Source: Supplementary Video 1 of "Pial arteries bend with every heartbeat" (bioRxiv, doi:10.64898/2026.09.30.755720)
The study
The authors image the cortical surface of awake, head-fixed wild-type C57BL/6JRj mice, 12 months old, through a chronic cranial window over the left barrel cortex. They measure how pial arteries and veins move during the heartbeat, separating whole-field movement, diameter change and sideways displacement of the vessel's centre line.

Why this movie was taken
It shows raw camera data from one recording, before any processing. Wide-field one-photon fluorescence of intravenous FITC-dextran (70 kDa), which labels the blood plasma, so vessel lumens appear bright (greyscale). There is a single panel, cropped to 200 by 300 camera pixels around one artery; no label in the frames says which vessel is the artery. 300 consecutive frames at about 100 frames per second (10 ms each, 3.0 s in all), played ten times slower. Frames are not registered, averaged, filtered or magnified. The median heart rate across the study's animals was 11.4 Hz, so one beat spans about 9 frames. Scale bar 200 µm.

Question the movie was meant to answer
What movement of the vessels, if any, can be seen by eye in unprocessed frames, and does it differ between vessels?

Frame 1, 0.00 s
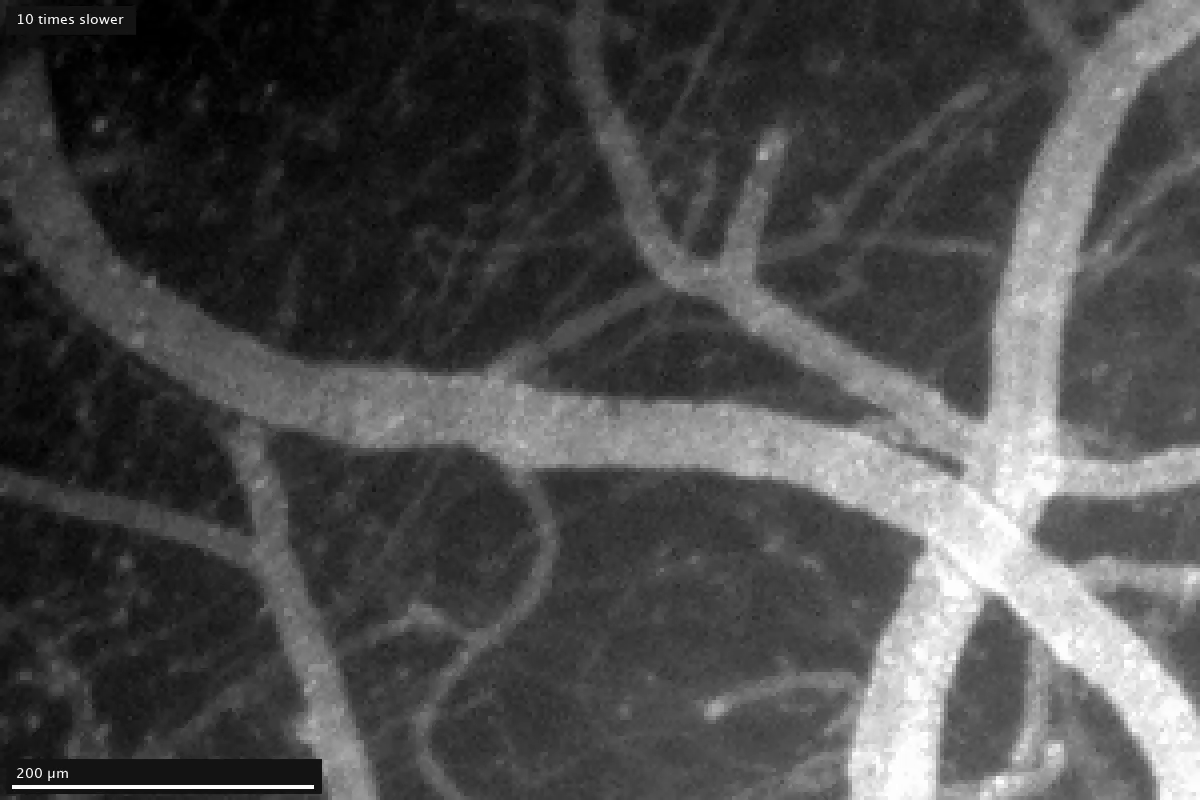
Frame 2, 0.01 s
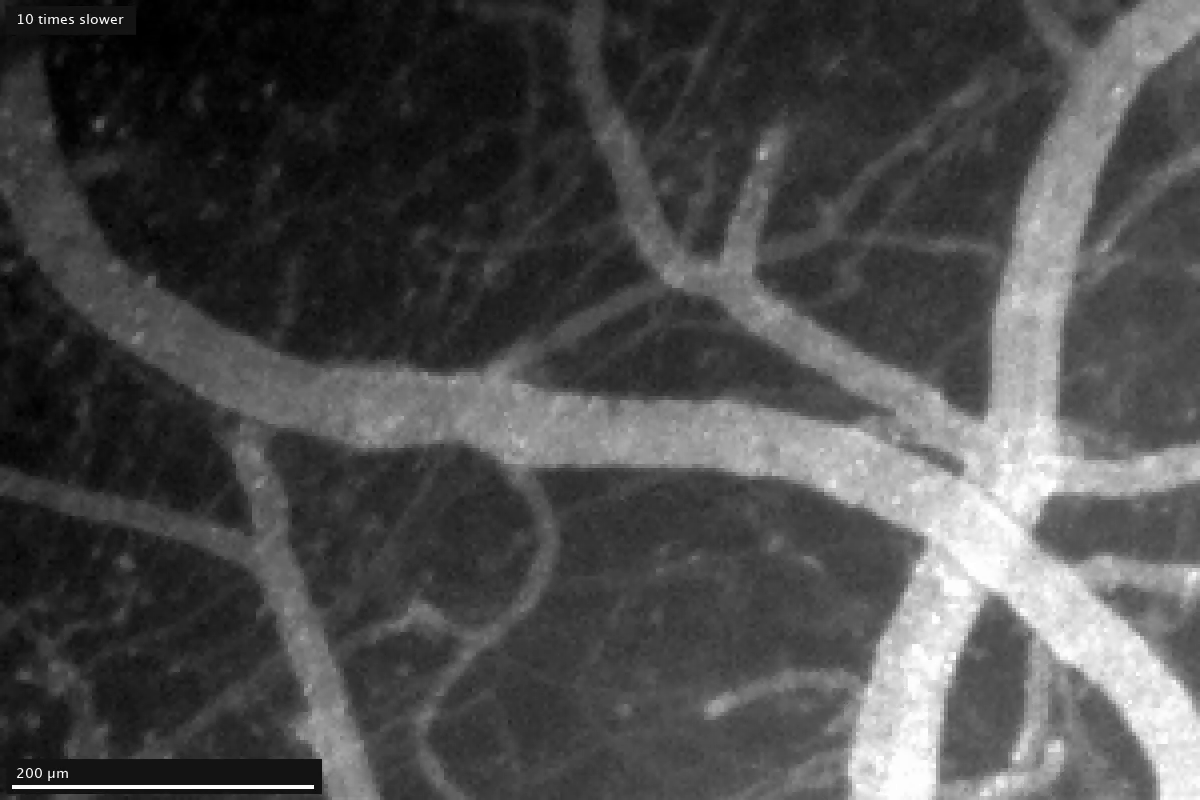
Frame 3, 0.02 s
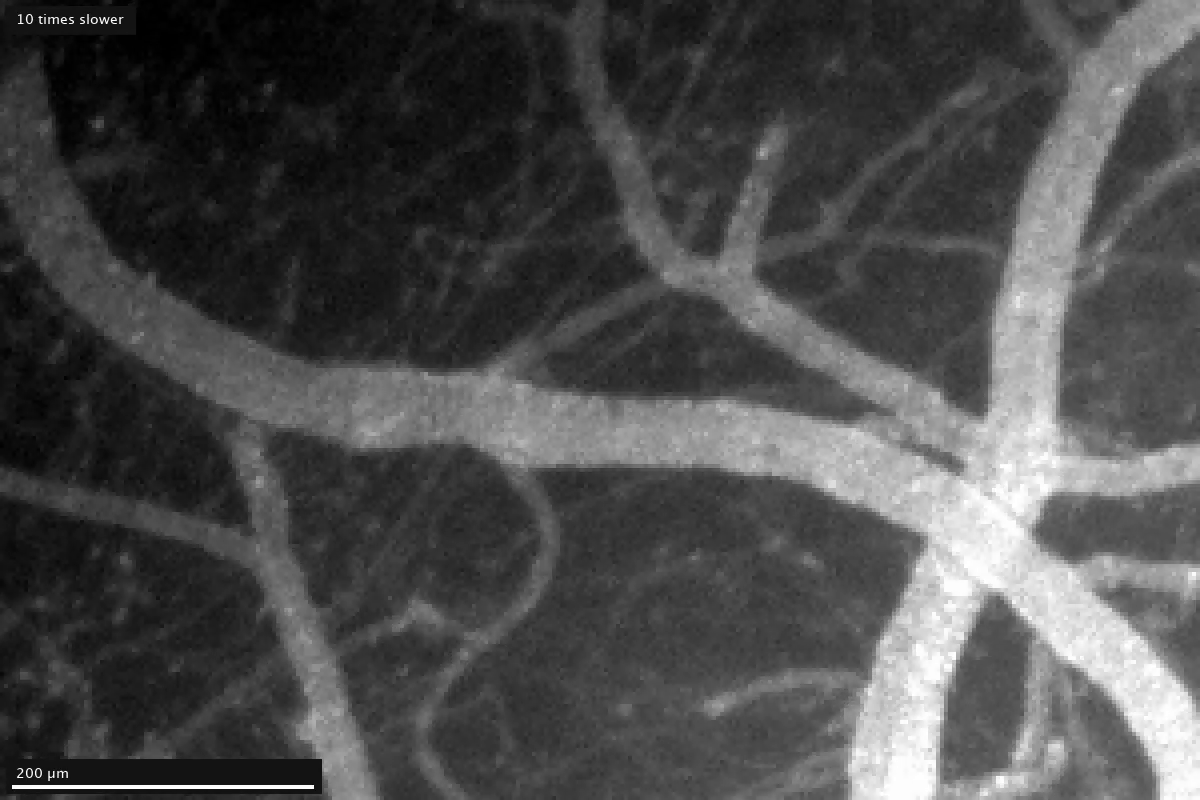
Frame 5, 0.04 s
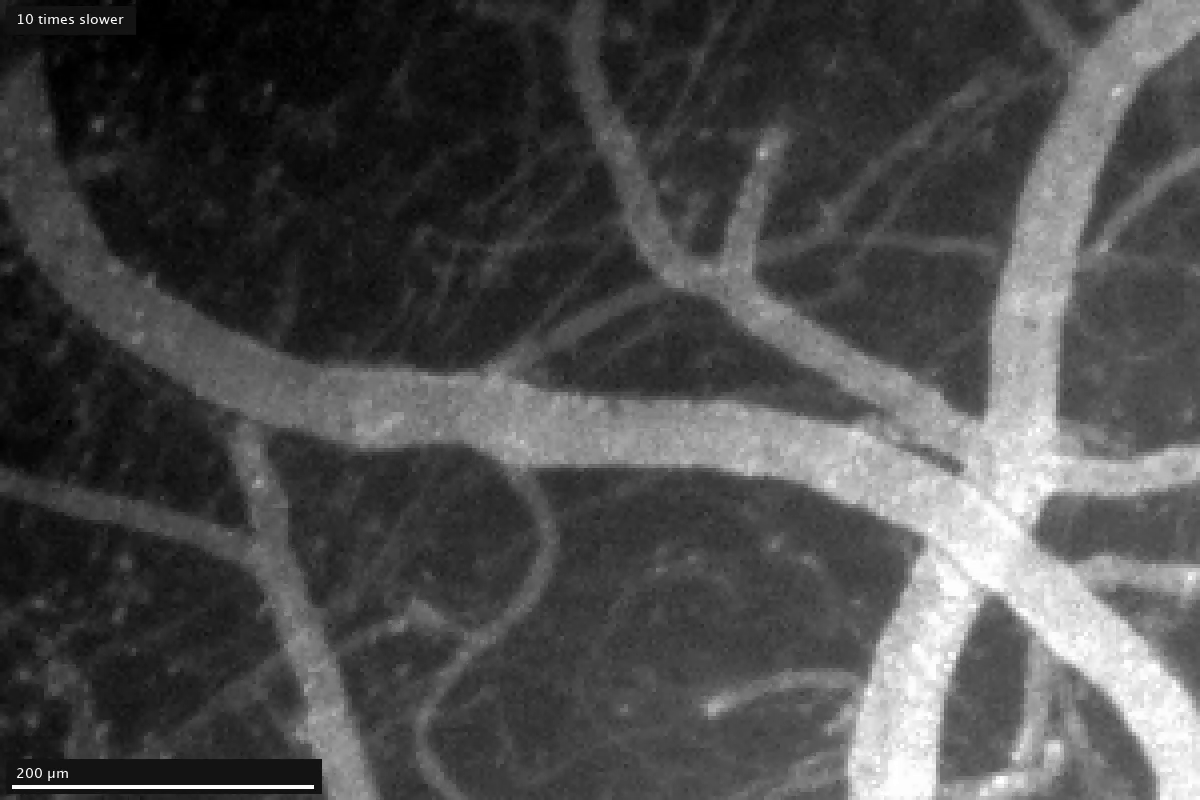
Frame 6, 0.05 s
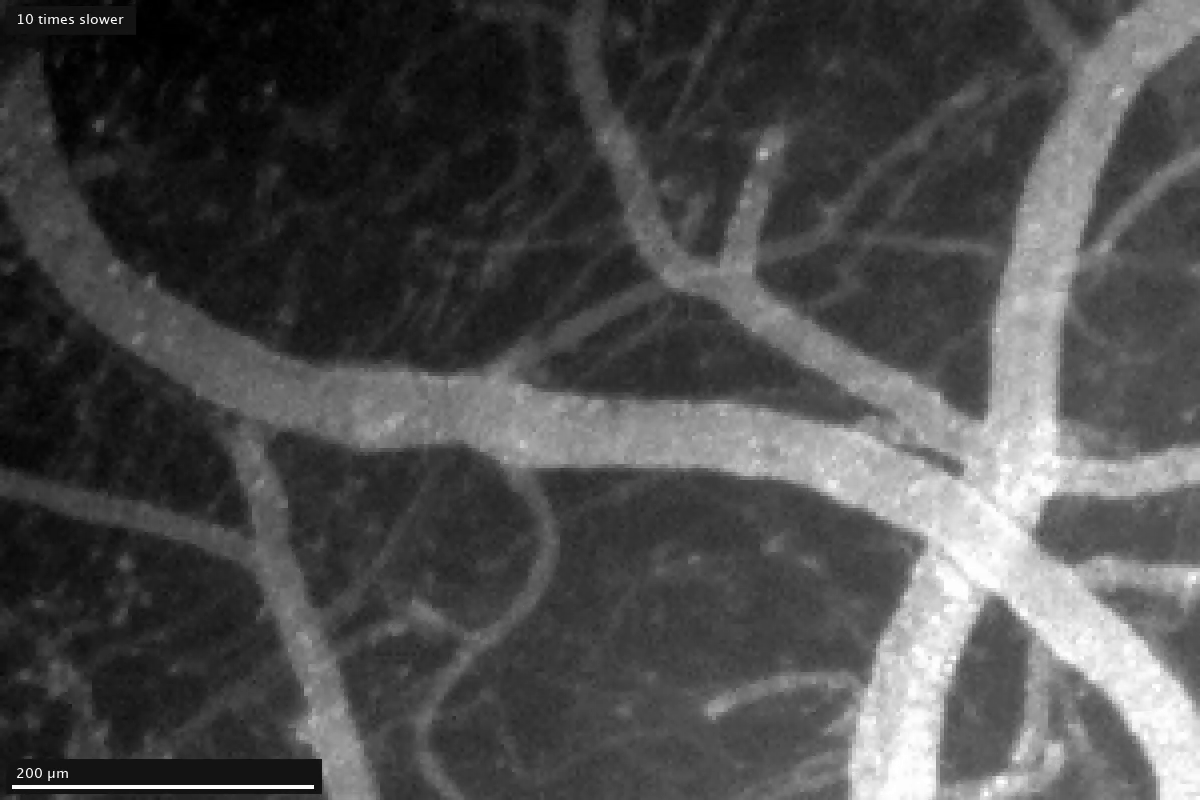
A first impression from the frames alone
Two oppositely curved arterial bends push toward their convex sides in step with each beat, with a nearly still stretch between. In the frame-by-frame measurements in my notes, the far bend swings about 2-3 µm and the bend near the crossing about 1.5-2 µm, together, over about 33 beats. The middle stretch hardly moves and the vein follows by less than 0.2 µm. Whole-brain movement would carry both bends the same way, but here they move in opposite senses in space. The fast outward push and slower return resemble an arterial pressure pulse. Inference: pulse pressure, flow momentum or slight axial lengthening makes a loosely held, curved artery more tortuous for part of each beat.

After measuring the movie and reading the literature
Brain-surface arteries bulge outward at their bends
In two recordings, each heartbeat pushed a mouse brain-surface artery toward the outside of the curve at 20 of its 22 bends, so the alternating bending largely follows the artery's own winding shape.

The artery in this raw recording changes shape with every heartbeat, much as the first reader described. I followed both walls in all 300 frames and removed tissue motion. Over 33 beats at 11.0 Hz, the far bend moves 2.7 µm and the bend near the crossing 2.0 µm peak to peak, the stretch between about 0.25 µm. In one shared direction the bends are opposed in 32 of 32 beats, so both move toward their convex sides, and both walls shift together. The opposite movement survives no registration, rigid registration and an affine fit; the node position, the stretch beyond the crossing and the vein's small motion depend on that choice. The outward push is steeper than the return. It is in phase with the artery's median widening, although local widening at the near bend was too weak to confirm this there.

Two bends cannot establish a rule about curvature, so I tested another recording. In the unmagnified panel of Supplementary Video 2, 18 of 20 arterial bends move outward, against 9 of 18 vein bends, and the scrambled control barely moves. Displacement follows signed resting curvature (r 0.71 and 0.79 on the long paths), and pooled over four paths no control in 20,000 matched it.

Several results limit this. Unrelated arteries can correlate by chance up to 0.75, and displacement and curvature periods agree on only one of four paths. One branch alone is not significant. Pooled veins show a weak positive relation, p = 0.02, falling to 0.11 without the main vein, which runs beside a bending artery. So curvature predicts direction well and size only roughly, in two recordings.

The cause is untested. Pulse pressure, directly or by lengthening the vessel, is the likeliest; textbook magnitudes make flow momentum too small.

The source paper reports the bending, its alternation, fixed nodes and near-still veins, and its Fig. 1 shows fringes on the outer sides of bends. I found no statement or plot relating displacement to the artery's own shape in the text, three figures and four supplementary figures. The physics is known from artery buckling theory, so this is a new case of a known kind.

A possible consequence is length change: an apparent 0.10-0.29% on the long paths, against 0.256% hoop and 0.0172% bending strain in the paper's energy model. Slip along the vessel could cancel it, and my attempt to measure slip failed. Comparing displacement with resting curvature in all 19 arteries would settle the rule.

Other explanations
1. Whole-field movement, rotation or shear: 2%. Opposite bends survive raw, median and affine frames; tissue over 200 µm away moves 0.17 µm raw.
2. A flexural wave whose layout is independent of vessel shape: 8%. Against: 18/20 signs, near-zero spatial lag, pooled nulls. For: unequal periods and non-proportional size. The paper uses wave language but does not claim independence.
3. Apparent shift from lumen brightness or background: 3%. Both walls move together and the scrambled control is flat in amplitude. For: texture inside the lumen follows the wall by only about 0-40%, probably because it is not on the wall; its origin is unknown.
4. Rolling readout: under 1%. About 2 ms over 200 lines, about 8° (readout rate; arithmetic mine).
5. Flow momentum: 2% (order of magnitude).
6. Uneven tethering by branches and crossings helps set the nodes: about 20% as a contributor, compatible with the main explanation, not tested.
7. Out-of-plane or helical motion: cannot be excluded in one plane.

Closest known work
NEAREST: the source preprint (10.64898/2026.09.30.755720), opened: same movement, alternation, fixed nodes and artery-vein contrast. Left as new: the direction of each bend follows the artery's resting curvature.
- PMC8414815 (artery buckling, Seddighi and Han), opened by passages: lumen pressure on unequal convex and concave wall areas gives a lateral load, and a small initial curvature is used to start deflection under pressure. Same physics; theory and simulation of artery models at millimetre scale, static pressure, no heartbeat or brain artery.
- PMC10284541 (flexural pulse waves, retinal and carotid arteries), opened by passages: same whole-tube motion, as slow guided waves; no curvature rule in the passages read.
- PMC13387277 (lateral pulsation of retinal vessels), opened by passages: pulsation amplitude against wall curvature in one vein of one subject; discusses asymmetric venous collapse.
- PMC6242982 (Mestre 2018), opened by passages: diameter pulsation after rigid registration; no bending in the passages read. The source says its Supplementary Movie 2 shows it; not viewed.
- PMC10409843 (coronary bending simulation), abstract only.
Recalled, not checked: visible throbbing of tortuous arteries (locomotor brachialis) and serpentine retinal pulsation.

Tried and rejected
- Axial-slip test from lumen texture: failed its positive control, not used.
- First tissue registration (gradient-weighted global fit) was biased, because cardiac tissue motion is not uniform; it made veins seem to move. Replaced by an equal-weight block median, with raw and affine frames.
- Cyan tissue arrows in a check came from an array-order mistake and are void; recomputed in a check.
- Curvature correlation within the main movie (0.95-0.97): two bends are too few.
- Single-artery significance: weakened by the cross-artery control; pooled test used.
- Spectral period matching: 475/475 µm on one path, but 866/433, 342/736 and 223/491 on the others; counts against, not for.
- Local diameter amplitudes are noisy at edges and branches.
- Loading Videos 2 and 3 whole ran out of memory; redone by phase averaging without the first loop.

